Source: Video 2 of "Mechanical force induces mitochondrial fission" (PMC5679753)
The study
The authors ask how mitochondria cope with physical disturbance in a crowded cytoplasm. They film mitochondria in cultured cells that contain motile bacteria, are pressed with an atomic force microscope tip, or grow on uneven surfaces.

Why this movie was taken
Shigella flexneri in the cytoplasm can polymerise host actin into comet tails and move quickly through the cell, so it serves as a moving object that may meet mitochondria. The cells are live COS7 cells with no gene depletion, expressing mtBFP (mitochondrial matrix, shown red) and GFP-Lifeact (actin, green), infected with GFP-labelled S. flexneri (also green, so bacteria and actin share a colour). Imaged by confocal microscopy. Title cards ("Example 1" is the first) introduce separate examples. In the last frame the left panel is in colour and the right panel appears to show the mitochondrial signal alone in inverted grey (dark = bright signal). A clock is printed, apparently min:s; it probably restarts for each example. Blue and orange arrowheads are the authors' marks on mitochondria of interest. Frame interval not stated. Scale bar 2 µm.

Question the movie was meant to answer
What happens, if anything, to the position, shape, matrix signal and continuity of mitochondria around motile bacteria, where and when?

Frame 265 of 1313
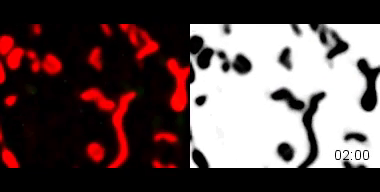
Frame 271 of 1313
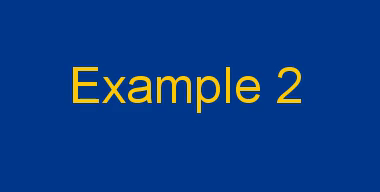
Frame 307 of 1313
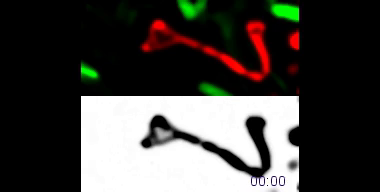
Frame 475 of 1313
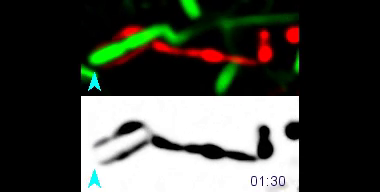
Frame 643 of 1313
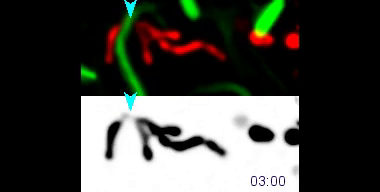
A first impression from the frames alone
The bacterium stalls where it meets a stationary bacterium, and its tail buckles while actin keeps assembling. Seen: from about 01:15 to 01:45 the leading pole barely advances, although the bacterium was fast before and leaves by 02:15. Over this time the tail thickens, brightens and kinks. The pole lies next to another bacterium that stays in place for the whole clip. It escapes by pivoting and leaving at a new angle. Inference: the stall may come from collision with an anchored bacterium rather than from mitochondrial resistance. The mitochondrion would then be held stretched for about 30 s because the bacterium was trapped, which may be why it divides here when brief hits elsewhere do not. The alternative is that the stretched mitochondrion acts as a mechanical trap.

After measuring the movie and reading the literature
Bacterium stalls inside a stretched mitochondrion; cause unclear
In one filmed encounter, a bacterium pushing through a mitochondrion slows almost to a stop and its actin tail buckles; slowing begins well before it visibly meets a neighbouring bacterium, but the film cannot decide whether the mitochondrion, the neighbour or something unseen holds it back.

The stall is real, but its cause cannot be decided from this film. Contact in depth, tension, outer membrane and actin separate from bacterium are all untestable here.

In Example 2 a two-cell Shigella rod enters the triangular end of a mitochondrion and draws it into a loop. The leading pole slows from 13-17 pixels per 5 s to 10.8 at 60 s, 5.7 at 75 s and about 2 at 85-100 s, then reaches 10.5 by 135 s. The tail develops a knot by 70-75 s and folds by 90-100 s. The rod turns from 15 to 78 degrees. Frozen display frames were excluded using the clock.

The first reader proposed collision with the stationary bacterium at the edge. Timing speaks against simple contact: slowing begins at a gap of 24-27 pixels, about 1.5 µm; the tail knot appears at 8-15; a dark gap of 3-8 remains at the deepest arrest; outlines merge only at 105-120 s, when motion is recovering. The neighbour does not recoil.

The slowdown coincides with stretching of the mitochondrial loop. In video 15 Example 3 a bacterium wrapped by mitochondria stands still in all four sampled frames over about 90 s with no bacterium ahead in view, then advances about 36 pixels around loss of the front tubule.

Other measurements go against mitochondrial braking. That bacterium stops again for about 16 min. Of the four examples in this movie, the two without a bacterium ahead cross mitochondria with no clear slowing; the two that slow, Examples 2 and 3, both approach a stationary bacterium. In Example 3 slowing also comes before outline contact and motion continues after it, and it too meets a mitochondrion at that moment, so the causes are confounded. In Example 2, loss of the matrix bridge at about 90-100 s does not restore forward motion; the pole creeps along the neighbour's flank and speeds up past its tip. I put mitochondrial loading at 40%, the neighbour at 30%, and an unseen obstacle at 25%.

The suggestion that the long hold explains fission is not supported: front matrix signal is mostly gone by 60 s, and the other three examples divide after shorter crossings.

Fig 1B pictures this event, bent tail included; the passages read discuss only fission. A septin route linking mitochondria to Shigella entrapment is published. Slowing on collision with mitochondria is, from memory, known for Listeria, unchecked. What is left is the order of events in one encounter.

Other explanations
1) Neighbouring bacterium as main cause, about 30%. For: both slowing encounters in this movie (Ex 2, Ex 3) approach a stationary bacterium, and both without one do not slow; creep along its flank, heading change, faster motion past its tip, no forward resumption at bridge loss. Against: deceleration and tail knot precede outline contact; a dark gap remains at the deepest arrest; outlines merge while motion recovers; no recoil; in Ex 3 the mask merges with the stationary bacterium and motion continues (oblique); video 4 Ex 2 reaches a bacterium without such arrest. In Ex 3 slowing (about 22 to 8-10 px per 5 s) likewise comes about 13-18 px short of the neighbour and coincides with meeting a mitochondrion, so the two causes are confounded. Not excluded: unlabelled material filling the gap, contact outside the crop (x<81) or in another plane.
2) Unlabelled obstacle (ER, cortex, cell edge), about 25%. For: the pole is deflected about 1 µm before the neighbour (heading 28 to 16 degrees, 65-75 s); second stall in video 15 Ex 3. Against: nothing visible; not testable.
3) Intrinsic motor change, about 5%: a two-cell rod; buckling implies continued push.
4) Freeze-frame artefact: excluded.
5) The 30 s hold explaining fission: not supported. The other 3 of 3 examples divide after shorter crossings, and most front matrix signal was lost by 60 s, before the stall.

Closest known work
Nearest opened: PMC5679753 (source): the same event pictured, analysed for mitochondrial fission; left as new is only the timing of slowing, tail buckling and outline contact in one event.
PMC4931556 (opened by passages): mitochondria promote septin cages that entrap actin-polymerising Shigella; shared theme of mitochondria and restricted motility, but a septin route rather than transient mechanical loading.
PMC6299245, PMC6526865 (abstracts only, not opened): septins entrap dividing bacteria; this is a two-cell rod, septins not imaged.
Lacayo and Theriot 2004 (Listeria, PtK2): recalled as reporting bacteria colliding with mitochondria and slowing briefly; not found by search and the guessed id was unavailable. Unchecked lead that would make the slowing ordinary.

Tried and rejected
Per-frame edge-bacterium mask was inflated by arrows; replaced by a static mask at three thresholds. Bridge intensity after 80 s is corrupted by arrows and panel frame; prong images used instead. Recoil of the edge bacterium: none beyond slow drift, and sub-pixel recoil would be missed. My earlier preference for mitochondrial braking was lowered after setting the four examples side by side: slowing went with a nearby stationary bacterium in 2 of 2 and was absent in 2 of 2 without one.

